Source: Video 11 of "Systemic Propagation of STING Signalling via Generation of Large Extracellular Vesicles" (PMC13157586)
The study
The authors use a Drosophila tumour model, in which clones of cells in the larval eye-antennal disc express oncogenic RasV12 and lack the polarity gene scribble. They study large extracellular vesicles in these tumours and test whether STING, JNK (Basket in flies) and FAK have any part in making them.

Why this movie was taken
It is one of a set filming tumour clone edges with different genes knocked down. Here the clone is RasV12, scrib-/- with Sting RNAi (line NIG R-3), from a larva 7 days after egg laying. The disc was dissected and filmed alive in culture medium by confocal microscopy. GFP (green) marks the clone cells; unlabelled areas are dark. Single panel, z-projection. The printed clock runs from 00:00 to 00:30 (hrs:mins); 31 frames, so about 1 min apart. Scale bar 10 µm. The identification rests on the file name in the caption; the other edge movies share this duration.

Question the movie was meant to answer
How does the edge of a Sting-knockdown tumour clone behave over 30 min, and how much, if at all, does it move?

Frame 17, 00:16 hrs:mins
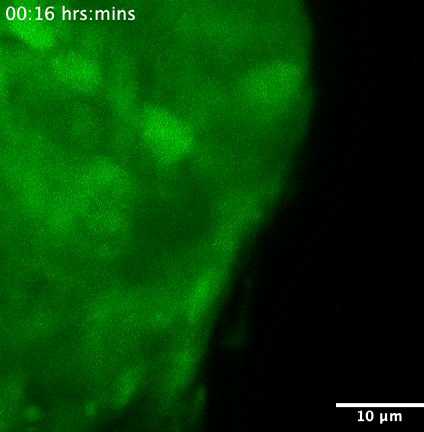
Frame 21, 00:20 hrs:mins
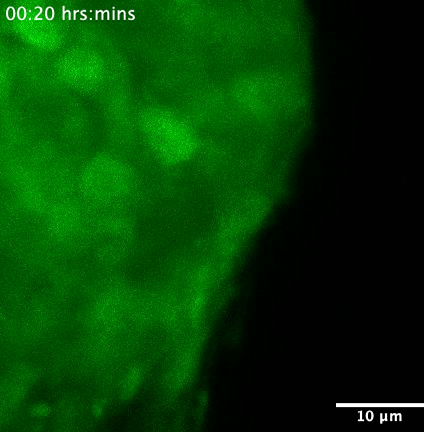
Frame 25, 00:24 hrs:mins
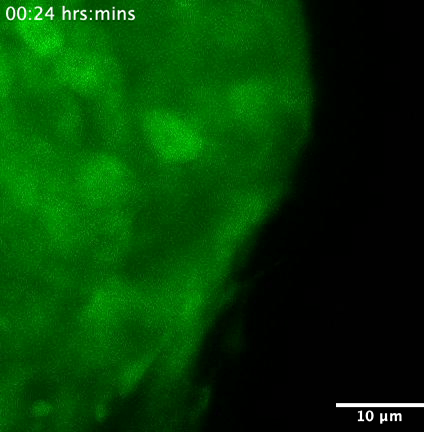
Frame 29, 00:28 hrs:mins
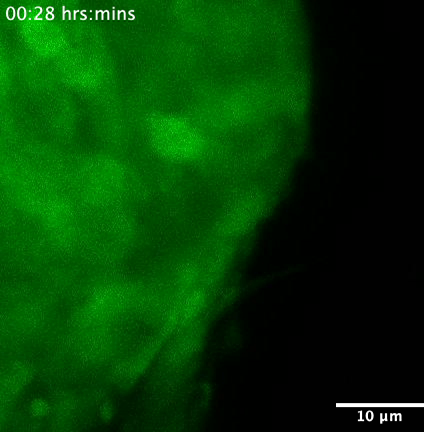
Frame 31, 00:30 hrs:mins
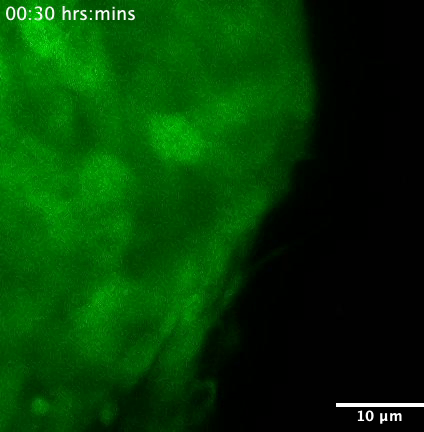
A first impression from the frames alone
The attached body becomes a loop with a GFP-poor interior, which argues against a simple cytoplasm-filled bleb. Seen: a 1–2 µm body present from the start draws out into a curved rim at about 00:21–00:22. By 00:30 it is a nearly closed loop 2–3 µm across with a dimmer interior, still against the clone. Established: cytosolic GFP enters an ordinary bleb, so a bleb should look filled. Inference: the cells here look filled, so GFP is probably mostly cytosolic. A dark interior would then suggest a curling lamella or cup closing around medium, a vacuolated body, or a looped filament. If the reporter is membrane-bound, a vesicle or bleb becomes likely again. A large vesicle made by cup closure rather than outward blebbing would be a different route from the usual one.

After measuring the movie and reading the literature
Dark-centred loop at tumour edge, probably a fold
One small bright body at the edge of a fly tumour looks like a dark-centred loop late in the movie, but a bright rim with a darker gap behind it was there from the start with about the same contrast, so a thin fold of cell turning or coming into view is likelier than a vesicle forming.

What cannot be tested comes first. Whether the dark centre is medium, vacuole or a thin layer of cytoplasm needs z-slices, a membrane marker or a dye, and this movie is one GFP channel in projection. What follows concerns one structure in one movie.

The late loop is seen. From 00:20 to 00:30 the darker centre is enclosed on all sides more completely than any of 565 dark spots in the nearby tissue in 7 of 11 frames, against 1 of 20 earlier frames. It is about 3-3.5 µm across. But the enclosure comes and goes: it falls back into the range of ordinary texture at frames 22-23 and 27-28.

The claimed change, from a filled body to a hollow one, is not supported. A bright rim with a darker gap behind it is measurable from the first frame. Rim over gap averages 1.77 in the first five frames and 1.70 in the last three; the gap is 8 px wide, then 11, then 9. Both parts fade, and the centre does not empty relative to the rim. The body was already elongated at 00:12-00:15. It shifts 33 px, while four of five other tracked patches shift 13-25 px the same way, so tissue movement carries much of it.

The premise about the label is sound. The stock is UAS-GFP.S65T, and one measured bud in a FAK-knockdown movie is filled with no central dip. A dark centre therefore does argue against a simple filled bleb, but a vesicle does not follow. The centre stays several times brighter than medium, which blur from a 20x dry objective could explain, and no closure or release is filmed.

Other movies point to ordinary edge shapes. The control tumour has a larger thin arch with a near-black interior, clear in 5 of 6 sampled frames, and the other Sting line has small pockets: 2 of 5 movies in all. None of the five shows a compact body turning into a closed loop. The arch flattens instead, so it proves that arches occur and not how this loop arose.

I read the structure as a thin fold or flap (55%), perhaps only turning into view (35%). The paper draws this edge as an outline in Fig 5f without resolving a loop, and attributes control edge motion to likely blebbing. Ruffles that collapse to bright bodies and unfurl are known in cultured cells (PMC8042924). What is left as new is a single descriptive instance, of low interest.

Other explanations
(a) A fold or overlapping margins already present and brought into focus by drift or tissue turning, with no real shape change: about 35%, not separable from the leading reading here. For: unchanged relative contrast, on-off ring score, rim outer edge sharpening from 6.4 to 5.3 px while whole-field fine contrast falls 3.27 to about 2.7-2.8, shared drift. Against: enclosure highest in three consecutive last frames. (b) Cup closing round medium to make a vesicle: about 3%. For: near-complete late ring. Against: no closure or release filmed, no sustained change in pocket size or relative darkness. (c) Vacuolated fragment or swollen bleb: about 4%. Against: early geometry is a rim beside tissue. (d) Membrane-bound GFP on an ordinary bleb: about 1%, by the stock list and the filled bud. (e) Noise or compression alone: about 2%; the rim and gap persist through all 31 frames.

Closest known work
Nearest opened: PMC8042924 (passages): Rac1-driven lamellar ruffles collapse to very bright compact structures and 'unfurl' again. Same: compact bright body opening into a thin sheet. Differs: cultured RPE1 cells, optogenetic drive, lattice light-sheet 3D evidence; here one structure in a projection, cause untested. PMC13157586 (source, opened): same movie; edge change read as blebbing, loop not described. PMC7616836 (passages): macropinocytic cups, Ras-linked, trap medium in an internal vesicle; a cup here is not shown. PMC11257967 (passages): EVs from protrusions, so a non-bleb origin for EVs is already an idea in print. PMC8191585 (search result only, not opened): mutant RAS increases ruffles and macropinocytosis. Left as new: only one descriptive instance of a dark-centred loop at a RasV12 scrib-/- Sting-i clone edge; six searches found no report of one.

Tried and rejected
Dip normalised to a background box that crossed the scale bar: discarded. Single-row profiles suggesting a one-third widening: not upheld by row medians over all frames. Same-row edge as reference for drift: circular, replaced by tracking other patches; single-template tracking was not checked by hand, so these motions are approximate. Coverage at +30% picks up bright tissue: used for size only. Edge-wide detector scores 0 at frame 3 of this movie although a rim and gap are measurable, so its zeros are weak. The Video 9 score at frame 31 fell on background and was not counted.

